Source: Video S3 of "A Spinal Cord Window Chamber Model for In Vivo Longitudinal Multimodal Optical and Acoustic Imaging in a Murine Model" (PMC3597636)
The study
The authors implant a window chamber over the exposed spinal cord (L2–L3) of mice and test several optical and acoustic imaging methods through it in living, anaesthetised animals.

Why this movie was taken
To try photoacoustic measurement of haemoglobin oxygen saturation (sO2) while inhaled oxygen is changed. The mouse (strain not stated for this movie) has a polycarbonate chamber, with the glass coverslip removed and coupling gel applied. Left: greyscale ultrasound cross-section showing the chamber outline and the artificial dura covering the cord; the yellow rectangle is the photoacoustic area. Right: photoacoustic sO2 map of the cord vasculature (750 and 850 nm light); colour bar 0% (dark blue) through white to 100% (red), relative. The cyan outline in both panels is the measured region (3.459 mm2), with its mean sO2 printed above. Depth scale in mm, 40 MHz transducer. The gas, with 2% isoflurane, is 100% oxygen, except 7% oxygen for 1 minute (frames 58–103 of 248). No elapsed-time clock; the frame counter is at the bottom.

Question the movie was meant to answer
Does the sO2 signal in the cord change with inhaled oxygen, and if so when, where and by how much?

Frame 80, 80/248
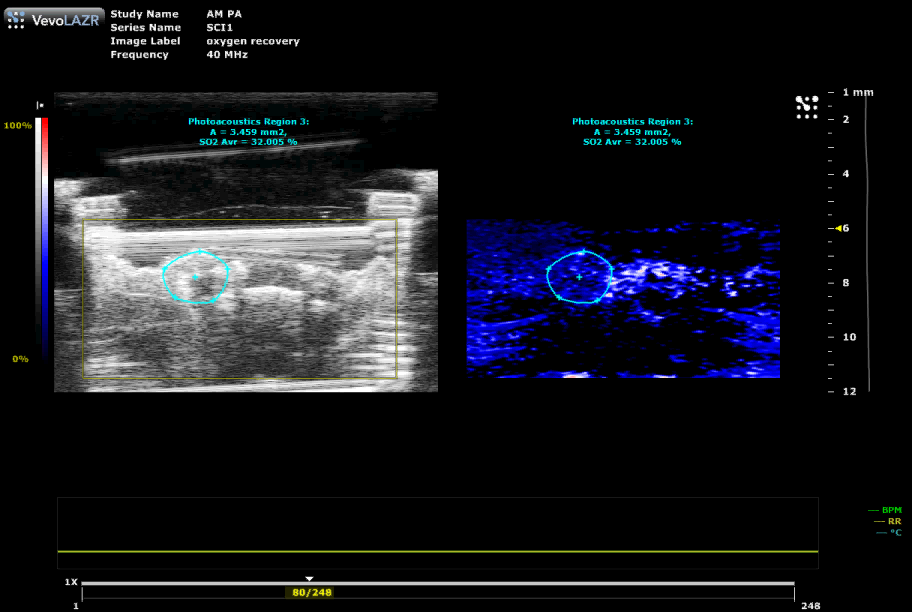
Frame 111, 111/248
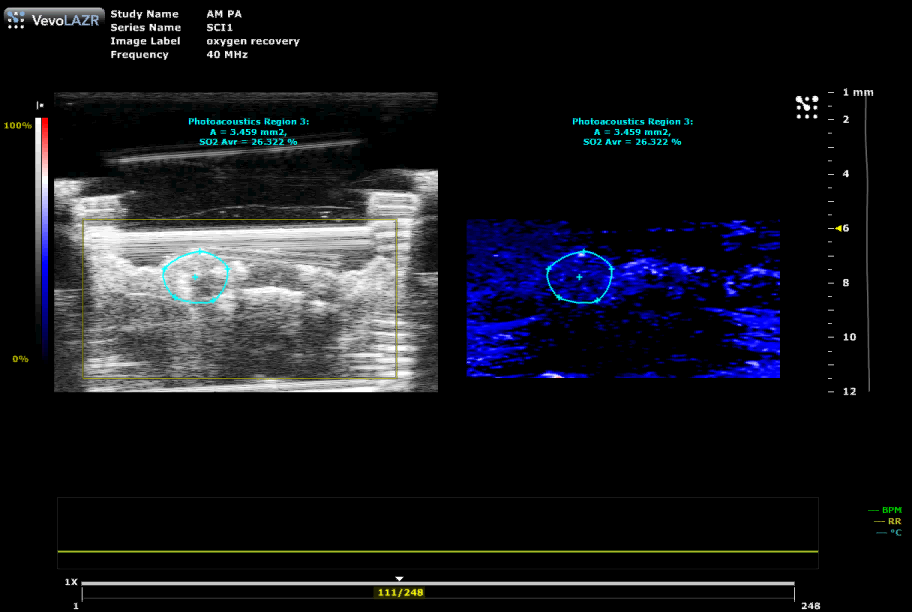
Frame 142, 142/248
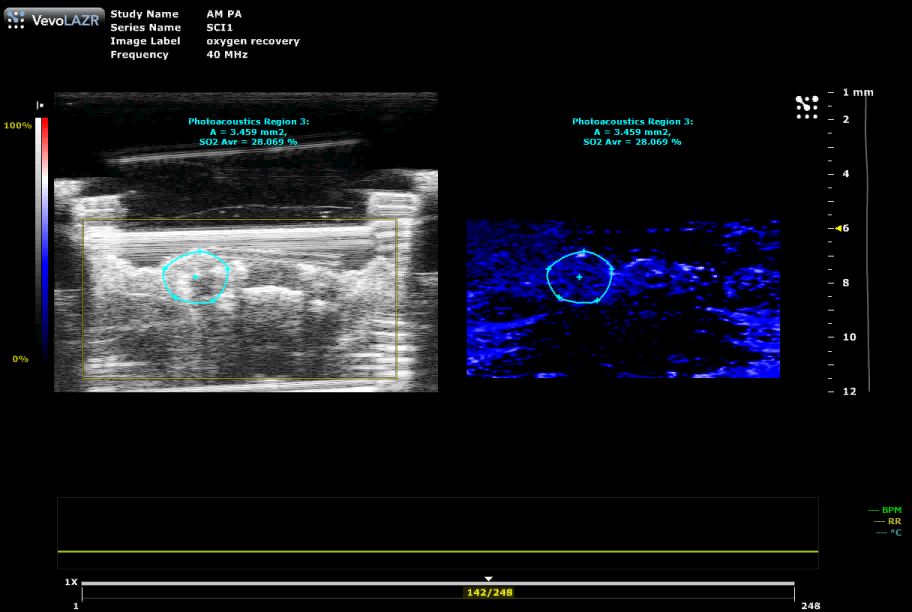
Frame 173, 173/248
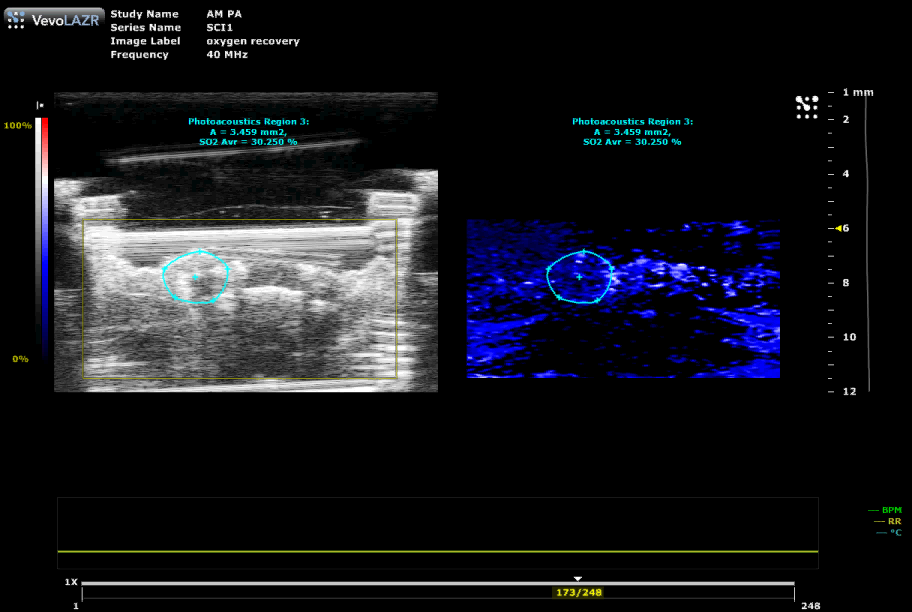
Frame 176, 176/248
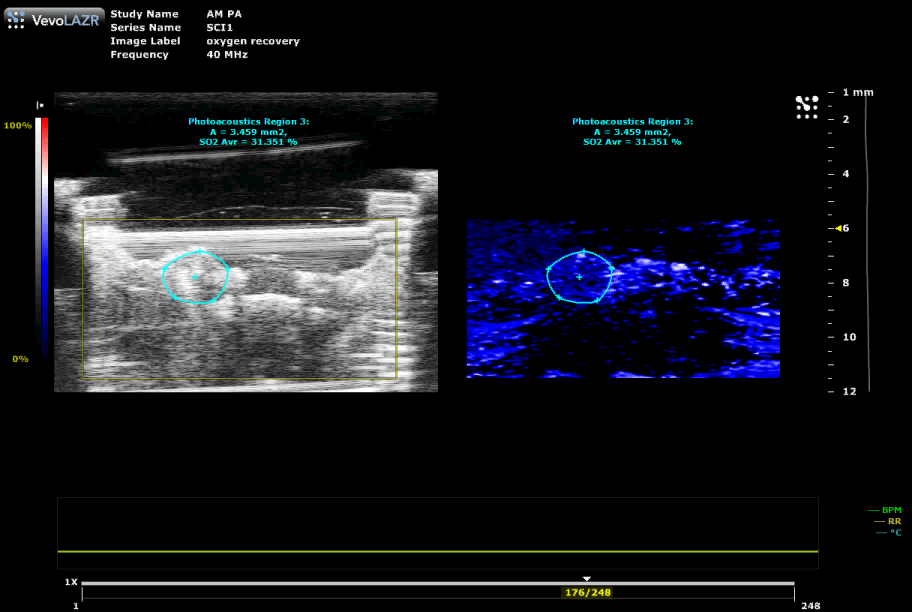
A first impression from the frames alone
The cord keeps desaturating for about half a minute after 100% oxygen is restored. Seen: the regional mean is 26.8% at frame 106, 20.9% at frame 120, 22.6% at frame 128 and 23.0% at frame 135. The notes put the lowest value, 19.4%, at frame 131, about 37 s after the switch if 46 frames are one minute. The cluster dims over the same period. Known: blood circulates in seconds in a mouse, so transit time alone is too short. Inference: slow gas washout in the circuit, post-hypoxic hypoventilation, or a fall in cord flow while extraction continues. The similar lag at onset (about 35 s) favours a gas delay, in which case the nominal one-minute window does not mark the animal's real exposure.

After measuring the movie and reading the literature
Cord oxygen keeps falling after oxygen is restored
In one gas change in one anaesthetised mouse, the spinal-cord blood oxygen signal kept dropping for about half a minute after full oxygen was nominally turned back on; the paper's own graph already shows a shorter version of this lag, and slow change-over of gas in the line and lungs is the likeliest but untested cause.

The observation is real, in one gas challenge in one mouse. The cause is untested, because airway oxygen, arterial saturation and cord flow were not recorded.

Seen. After the nominal return to 100% oxygen at frame 103, haemoglobin saturation in the measured region kept falling, to 19.4% at frame 131; 32 of 32 frames from 104 to 135 lie below the lowest baseline frame. The neighbouring vessel cluster, decoded with the movie's colour bar, went from 41.5% at baseline to 24.2% just after the switch and 16.9% at frames 116-135. Three of three vascular areas dip, and none of four control areas do, so this is a blood signal rather than laser drift. The areas share one sweep and are not independent replicates. The trough falls at frames 128-132 in 16 of 16 fits, about 30-35 s after the switch. Motion is small and frame averaging could add about two frames. The rebound near frame 124 is shared with noise and is not biology.

The reader's equal onset lag of 35 s is not secure. The cluster leaves baseline 9-18 frames after the first switch, about 11-22 s, but in other traces onset moves with the definition and correction, and all four control areas also sag slightly at frames 58-80. Unequal lags cannot be claimed firmly.

Inferred. Slow arrival of the new gas is the likeliest cause. A one-delay washout model captures about 90% of the cluster's variance, but only 65-72% in the other traces, and its linear form turns 5-11 frames too early; a longer second delay helps in two of three traces. Slow mixing, an imprecise switch mark or modest physiology could fill that gap. Tissue-motion events continue through the trough, which argues against long apnoea, though they are somewhat fewer and breathing depth cannot be judged. A fall in cord flow is unlikely: hypoxia with hypercarbia raised flow in sheep.

The paper already plots the phenomenon. In Figure 6 saturation is about 38-40% when oxygen is restored and falls on to about 21.5% some 20 s later; the text gives only the drop and a 30 s recovery. Movie and figure disagree in baseline and timing, unexplained. The stated frames match the figure's axis at 300 s for 248 frames, giving 54 s of hypoxia, so the time base is uncertain. The nearest independent study, in rat placenta and skin, reports recovery over about 80 s, so slow recovery after a gas switch is ordinary.

What remains is practical: the marked minute may not delimit this animal's hypoxia, and the lag should not be read as cord physiology.

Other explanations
1. Frame labels or time base wrong (about 0.15 as main cause). For: 58 and 103 x 300/248 = 70.2 and 124.6 s, exactly the Figure 6 lines; this gives 54 s of hypoxia, not 60; the movie fits Figure 6 poorly at that scale (R2 0.58-0.62, eyeballed curve). Against: both traces have the trough after the switch. Cannot be settled without the raw clock.
2. Post-hypoxic hypoventilation (about 0.08). For: plausible under isoflurane (general knowledge). Against: tissue-motion events recur about every 5 frames through the trough (106, 111, 116, 122, 127, 133, 138, 144), so no long pause. Not excluded: events at frames 104-143 were somewhat fewer (7, 0.175/frame, against 0.19-0.24 elsewhere) and sampling is too slow for true breathing rate or depth.
3. Fall in cord flow with continuing extraction (about 0.05). For: vein sO2 falls more than artery sO2 in hypoxic mouse cortex (PMC9110749), so a venous-weighted signal could fall this way. Against: breath-hold hypoxia with hypercarbia raised cord flow in sheep (PMC3865183). Untested here: no flow or remote-tissue reference.
4. Imaging artefact (about 0.02). Against: 0 of 4 control areas dip at the trough, small drift, short averaging. It does explain the frame 124 bump and perhaps part of the early sag at 58-80.

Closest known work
Nearest: PMC3597636 (opened), the source; Figure 6 plots the same post-switch fall, about 20 s rather than about 33 s, without comment. What is left as new is only the longer lag in the movie and the movie-figure mismatch.
Nearest independent: PMC5232166 (opened in passages): rat placenta and skin, photoacoustic sO2 at 750/850 nm, 0.8 frames/s, 100% to 5% to 100% oxygen. Same method and challenge; return took about 1 min 20 s in every region. Differs in organ, species and 4 min of hypoxia; passages read give no fall after the switch, and I did not view its Figure 3.
PMC9110749 (opened in passages): mouse cortex, 2 min of 3% oxygen; falls and recovers, no lag given in passages read.
PMC8996517 (opened in passages): mouse lumbar cord, air to 100% oxygen over 20 min; no hypoxic challenge.
PMC3865183 (opened in passages): sheep cord, breath-hold raises flow and lowers saturation.
PMC12281473 (opened in passages): mouse brain gas-switch kinetics by MRI.
PMC12763544 (opened, abstract only): mouse muscle hypoxia cycles; no lag given.

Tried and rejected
Laser or electronic drift: 0 of 4 control areas dip at the trough, though they carry brief spikes and a small sag at 58-80. Motion drift: at most 0.12 pixel. Frame averaging: too short. Apparent absence of breath-motion frames at 112-143, which suggested apnoea: disappeared with a local-median measure (example event). Matching the movie to Figure 6 needed 0.8 s/frame and a 40 s shift, not physical. Withdrawn from my first draft: a firm 15 s onset lag, since onset moves between frames 46 and 91 with trace, definition and noise correction.

